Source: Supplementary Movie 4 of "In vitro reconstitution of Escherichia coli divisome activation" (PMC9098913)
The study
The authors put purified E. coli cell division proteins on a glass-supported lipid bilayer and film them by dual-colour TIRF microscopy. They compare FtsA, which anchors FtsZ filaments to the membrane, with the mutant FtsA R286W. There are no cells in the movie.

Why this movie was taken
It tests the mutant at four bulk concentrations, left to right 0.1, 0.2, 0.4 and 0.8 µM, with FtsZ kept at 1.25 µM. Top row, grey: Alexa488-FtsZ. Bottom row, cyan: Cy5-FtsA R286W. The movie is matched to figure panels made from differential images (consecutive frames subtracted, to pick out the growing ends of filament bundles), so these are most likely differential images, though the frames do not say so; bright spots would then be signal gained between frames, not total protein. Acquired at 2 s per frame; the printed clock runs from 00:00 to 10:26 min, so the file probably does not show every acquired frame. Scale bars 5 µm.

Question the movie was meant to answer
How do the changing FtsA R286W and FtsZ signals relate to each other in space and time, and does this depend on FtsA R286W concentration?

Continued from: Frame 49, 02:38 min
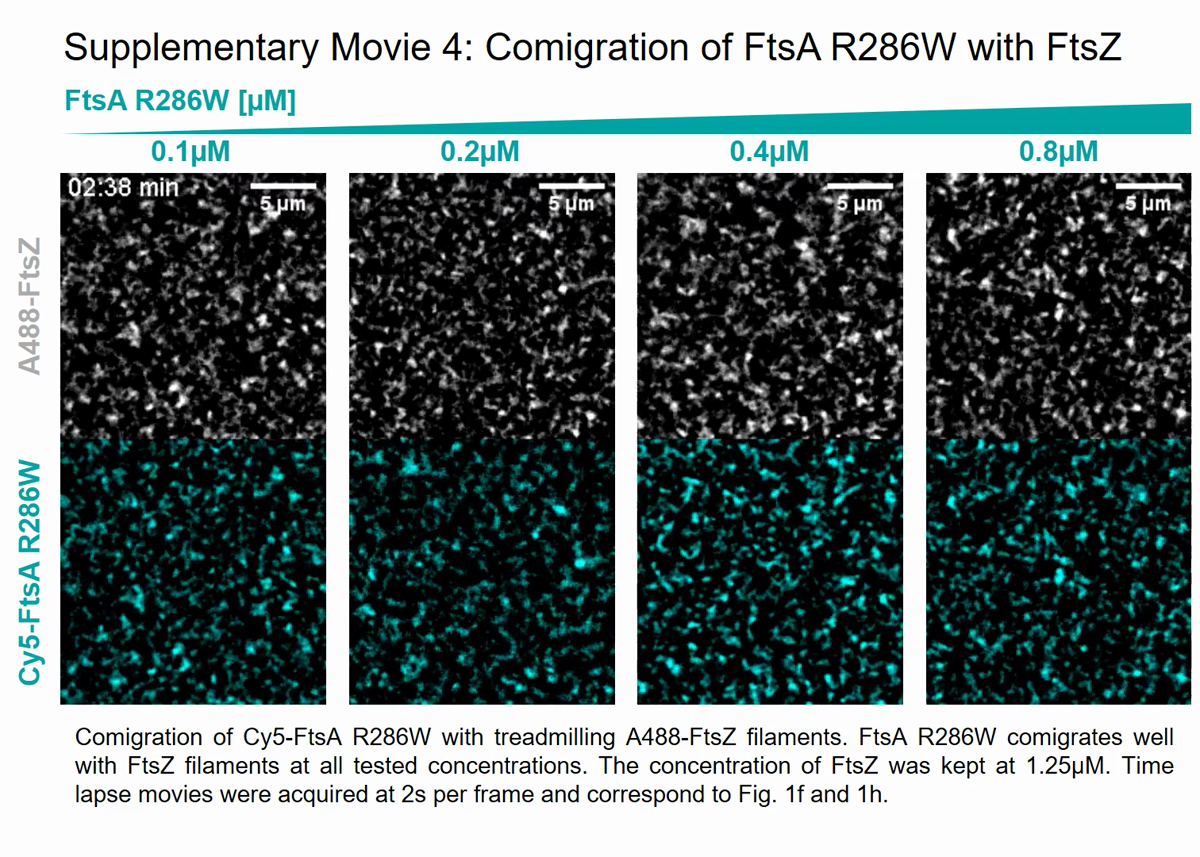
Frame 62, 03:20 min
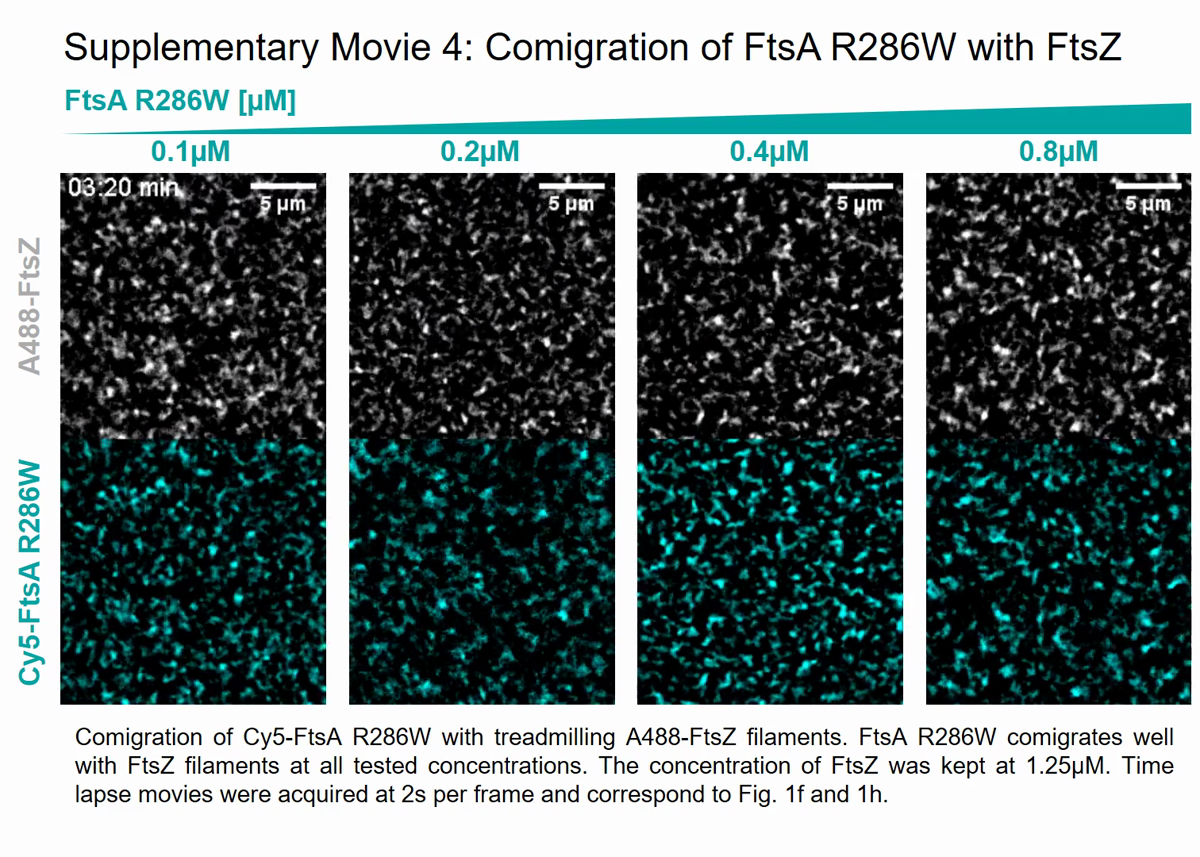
FtsZ and FtsA R286W keep turning over past three minutes, with their sites of gain redrawn at all four concentrations and no loss of overall activity, so GTP has probably not run out.

The clearest shared structure is at 0.8 µM. At 168 to 170 s FtsZ gains signal in a small loop, between one and two micrometres across, and FtsA R286W gains in a closely matching loop. By 178 s the loop has become a forked cluster, again with the same outline in both proteins, and it fades only after about 184 s. Two proteins changing shape together is stronger evidence than overlap of compact spots that the anchor joins the same polymer. Curved FtsZ bundles are known to form rotating rings about 1 µm across on bilayers (PMC5979038), but the unsubtracted companion movie shows no closed ring at this spot, so short bundles crossing there is the better reading.

At 0.8 µM, FtsA R286W patches are again broad and strong from 164 to 184 s, then finer and sparser by 194 s. This further reversible swing still offers no lasting concentration effect.

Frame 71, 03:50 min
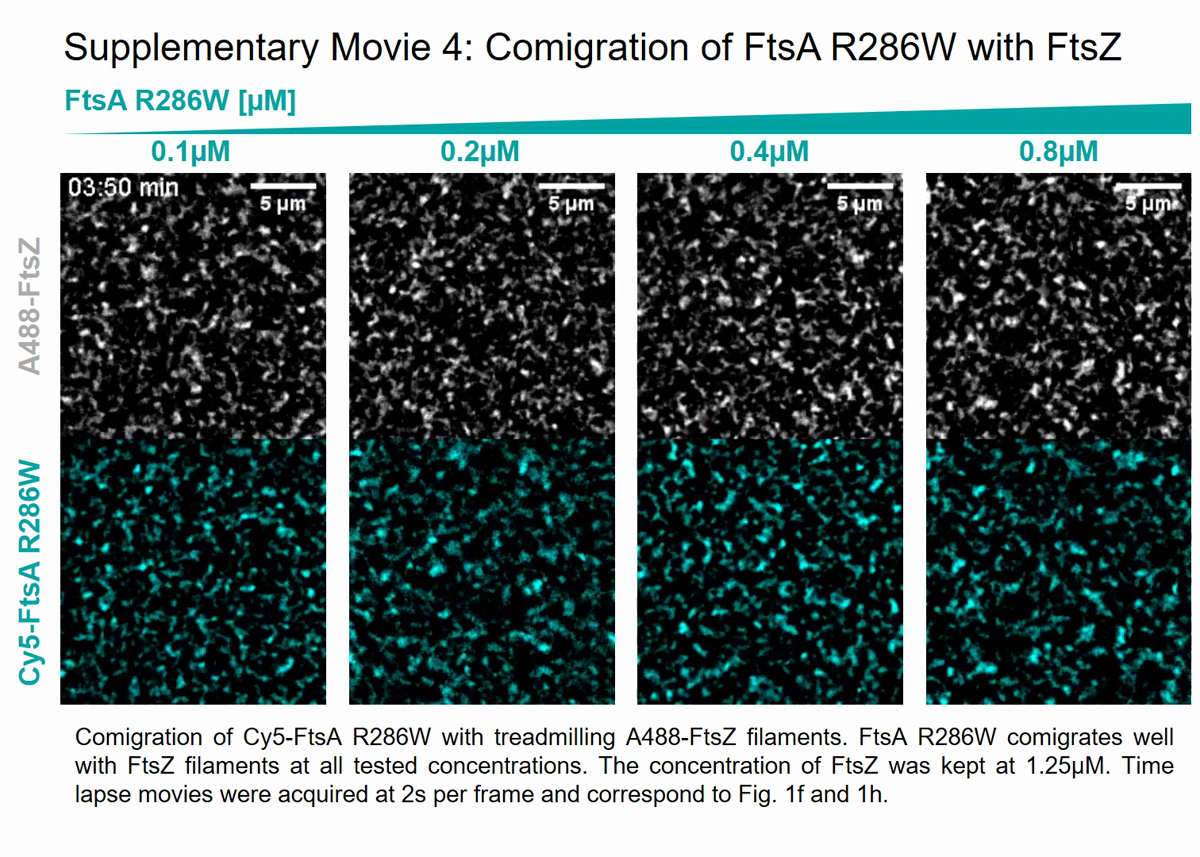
FtsZ and FtsA R286W keep exchanging at all four concentrations through 230 s, and their gain is still moving outward together at roughly 30 to 50 nm/s, so treadmilling probably still has GTP to run on.

The most informative site is at 0.2 µM. FtsZ gains in an unusually large, compact cluster at 210 s and again at 216 s, and FtsA R286W gains in a similar cluster close by; by 224 s both have faded. Several bundles probably meet there, so growth offers fresh tails to the anchor. The FtsA R286W cluster appears displaced by about 1.5 µm, and the whole field at 0.2 µM shares that same displacement. A single fixed offset means channel misalignment, not an anchor lagging behind FtsZ. Smaller fixed offsets of about 0.4 µm apply at 0.1 and 0.4 µM, and none at 0.8 µM.

At 0.1 µM, FtsZ gain changes from broad, hazy patches to a finer, more even pattern by 230 s while FtsA R286W gain changes less. Growth may have become more dispersed, but a focus change remains possible.

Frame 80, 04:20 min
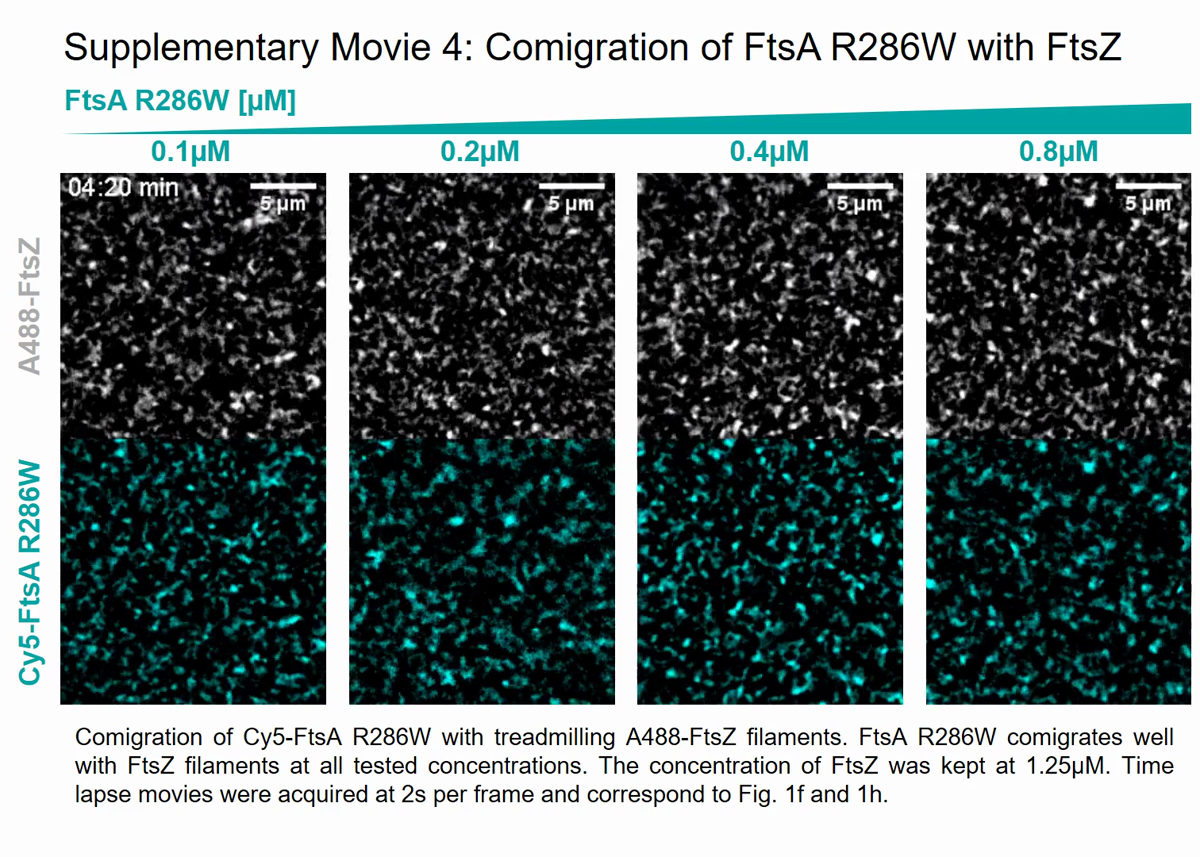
FtsZ and FtsA R286W stay in the same turning-over state through 260 s: both redraw their sites of gain within seconds at all four concentrations.

At 0.2 µM the two proteins remain tightly paired. FtsA R286W gains in two compact clusters about 4 µm apart at 256 s and again at 260 s, and once the 1.5 µm channel offset is allowed for, FtsZ gains prominently at both matching places. The pairs rise together from about 250 s. The anchor is more conspicuous than FtsZ at both, perhaps because more anchor binds per tail there, though display scaling could do the same. In the unsubtracted companion movie one of the two clusters lies on the rim of an FtsZ ring about 1.5 µm across, so the anchor is probably joining polymer as the ring grows. There is no need to invoke anchor collecting on bare bilayer or a labelled aggregate.

At 0.4 µM, gain in both proteins is strong at 236 to 240 s, and the FtsA R286W pattern is finer by 256 to 260 s. This reversible swing again shows no lasting concentration effect.

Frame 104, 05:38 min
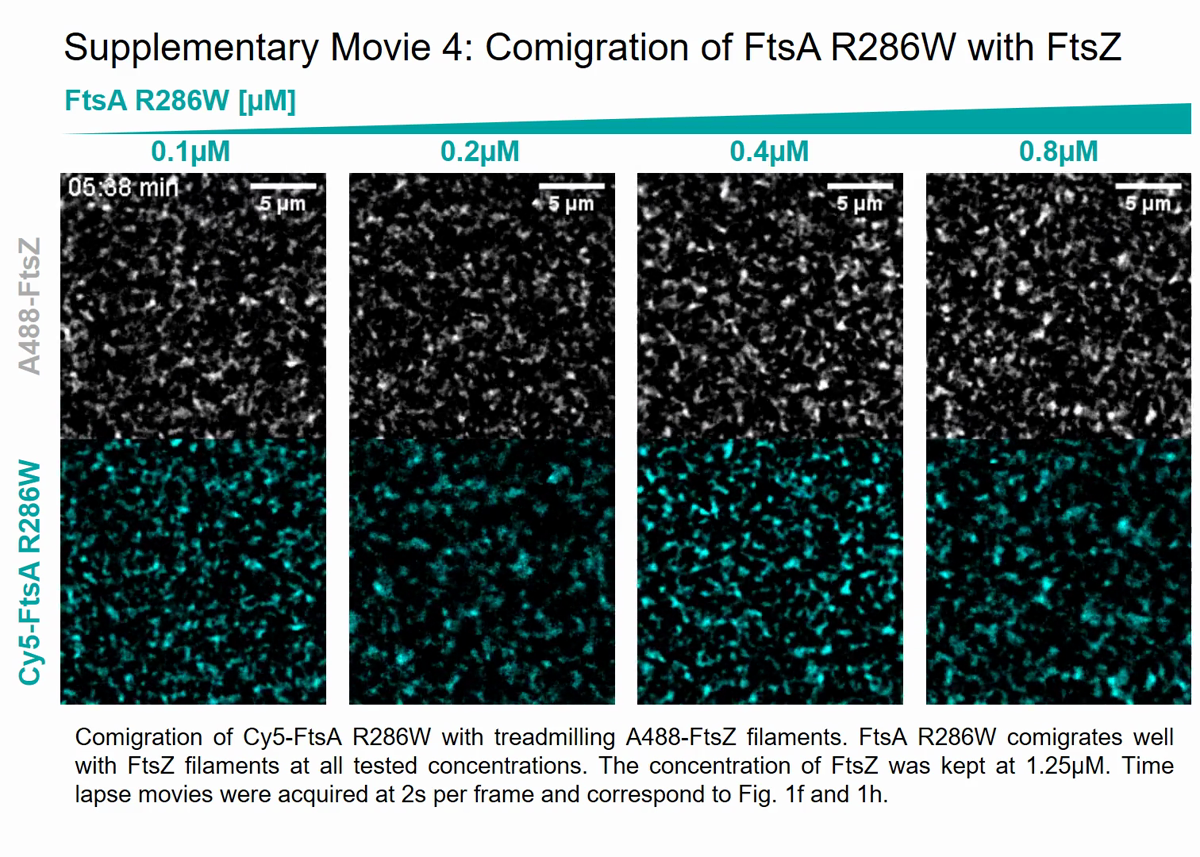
FtsZ and FtsA R286W keep turning over past five and a half minutes. Both have redrawn their sites of gain at all four concentrations, with no sustained loss of activity, so GTP probably still sustains assembly and loss.

By 338 s FtsA R286W gain is hazier at 0.2 and 0.8 µM, with broad, soft patches, while FtsZ gain there stays finer and FtsA R286W stays crisp at 0.1 and 0.4 µM. Anchor exchanging on the bilayer beyond the filaments could look like this. In the unsubtracted companion movie, however, whole FtsA R286W bundles at 0.2 and 0.8 µM have been blurring steadily for minutes, as a drifting focus in that channel would produce. The pattern does not follow concentration, and the strength at 0.2 µM rises and falls repeatedly.

The two compact FtsA R286W clusters seen at 0.2 µM at 260 s no longer stand out. They were probably transient sites of shared growth, since FtsZ gained there too and a steady aggregate would not have appeared in subtracted frames at all.

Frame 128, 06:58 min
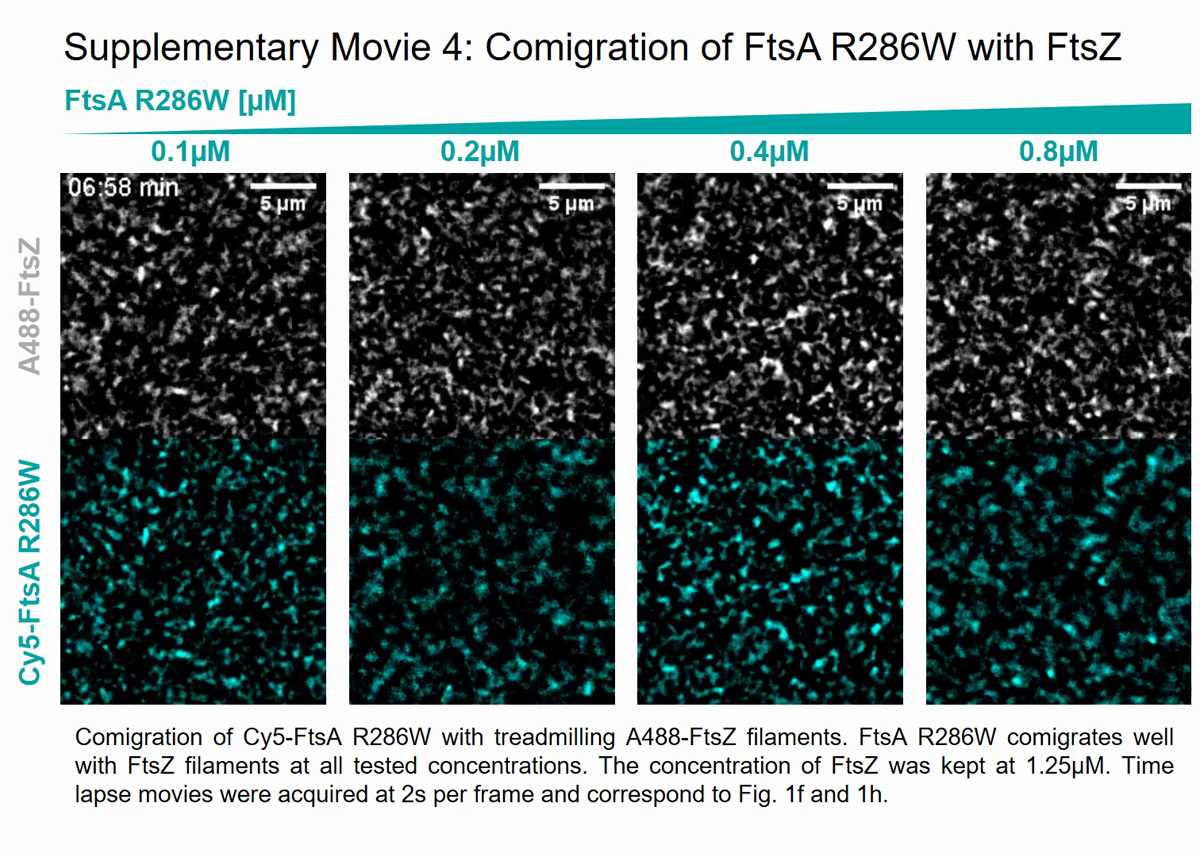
FtsZ and FtsA R286W keep turning over to 418 s. Both redraw their sites of gain at all four concentrations with no loss of overall activity, so GTP probably still fuels treadmilling. The gain hides a stable part of the system: in the unsubtracted companion movie several bundles at 0.2 µM, rich in both proteins, have held the same place since the first minutes while the network around them changed.

Local pairing is clear again at 418 s. At 0.4 µM, FtsZ gains along a slanted streak a few micrometres long and in an irregular patch beside it, and FtsA R286W has counterparts to both. At 0.1 µM a short flat streak is shared, and at 0.8 µM a compact cluster. The anchor thus still joins the same polymer across an eightfold concentration range, probably by binding newly exposed FtsZ tails.

The hazier FtsA R286W texture at 0.2 and 0.8 µM has lasted the whole interval, so it is not a brief focus swing. A persistent focus offset in that channel is likelier than a concentration effect, because 0.4 µM stays crisp.

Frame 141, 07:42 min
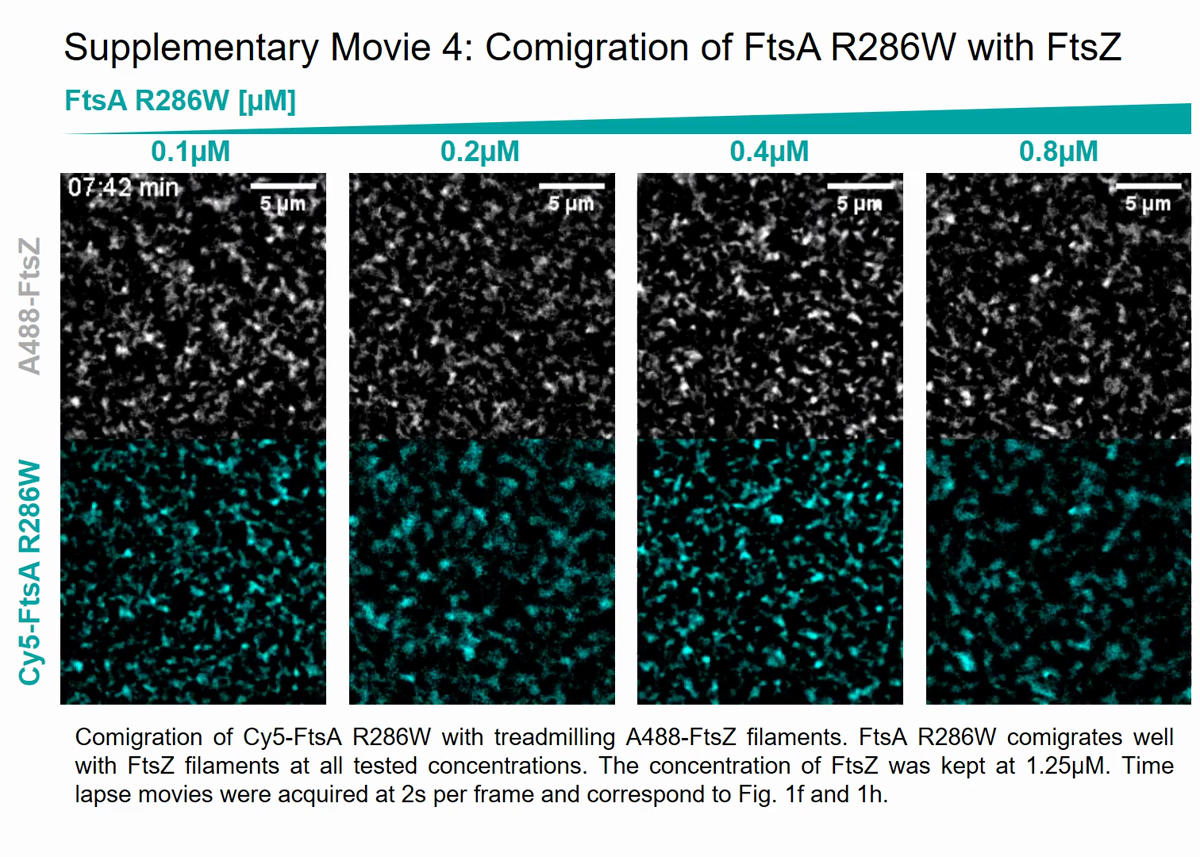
FtsZ and FtsA R286W keep turning over to 462 s, redrawing their sites of gain at every concentration without a sustained fall in activity, so GTP probably still supports assembly and loss.

At 0.2 µM, FtsA R286W gains in a compact cluster at nearly the same place at 432 and 442 s, and FtsZ gains at the matching place once the channel offset is allowed for. By 448 s that cluster has faded and another stands out almost 4 µm away, again with an FtsZ partner. Travel between them would need about 600 nm/s, far above treadmilling speeds, so both proteins more likely began a new round of growth at the second site. The first site stood out for about 10 s, which is roughly the interval over which each map sums gain, so one growth event is enough to explain it.

FtsA R286W gain at 0.8 µM is sparser by 462 s and still soft-textured, as at 0.2 µM, while 0.1 and 0.4 µM stay crisp. The difference still does not follow concentration.

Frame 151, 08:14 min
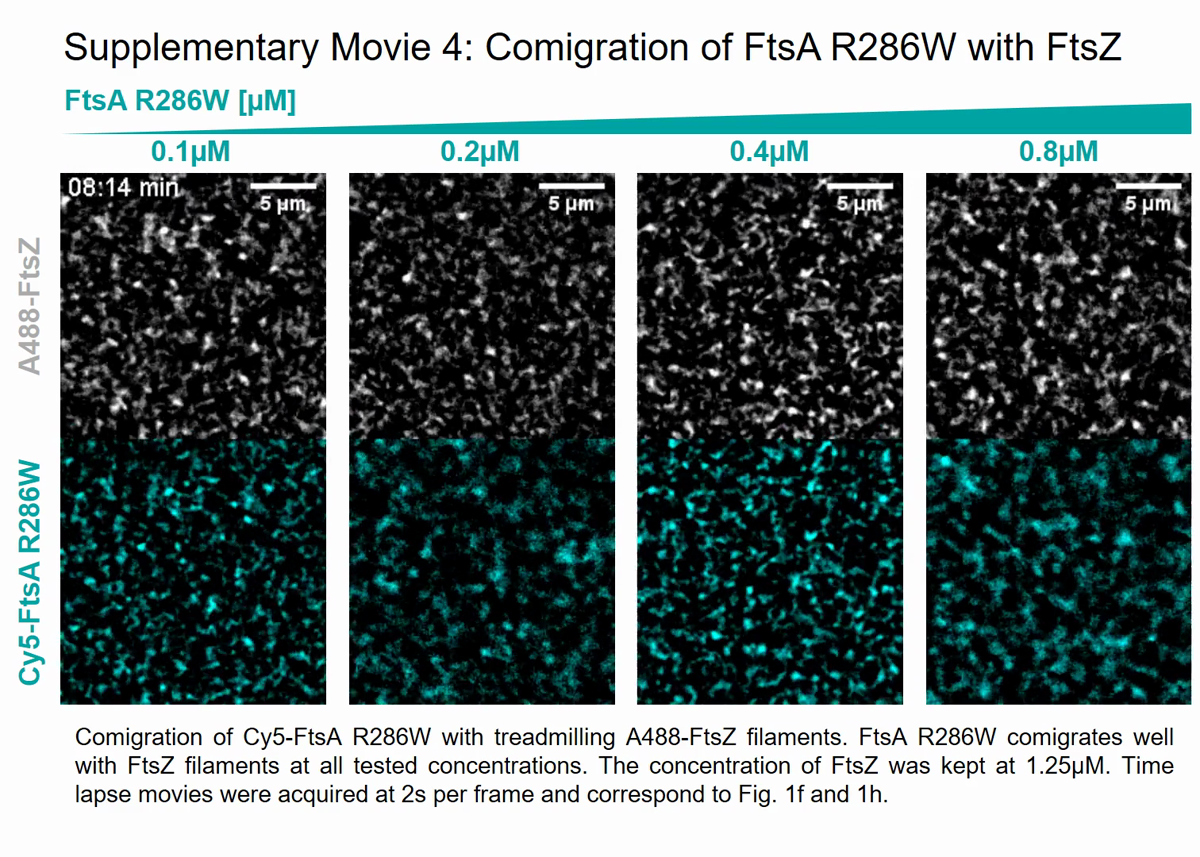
FtsZ and FtsA R286W keep turning over through 494 s, and local pairing is again visible across the concentration range. At 0.1 µM, FtsZ gains in slanted streaks at 468 s, and FtsA R286W has apparent counterparts, including one clear slanted segment. By 478 s they no longer stand out, as expected if the anchor shares the short life of growing polymer. At 0.2 µM, FtsZ gains in a compact site at 468 and 470 s, and FtsA R286W gains nearby, displaced by the same 1.5 µm as the rest of that field, so the two are in the same place.

At 0.8 µM, FtsA R286W gain is sparse to 488 s, then strengthens across the field by 494 s, with a flat streak and a compact cluster nearby matched in FtsZ. Those matches support shared growth, but the field-wide rise coincides with the start of an abrupt sharpening of the FtsA R286W channel in the unsubtracted companion movie, so it reports refocusing and not lasting recruitment.

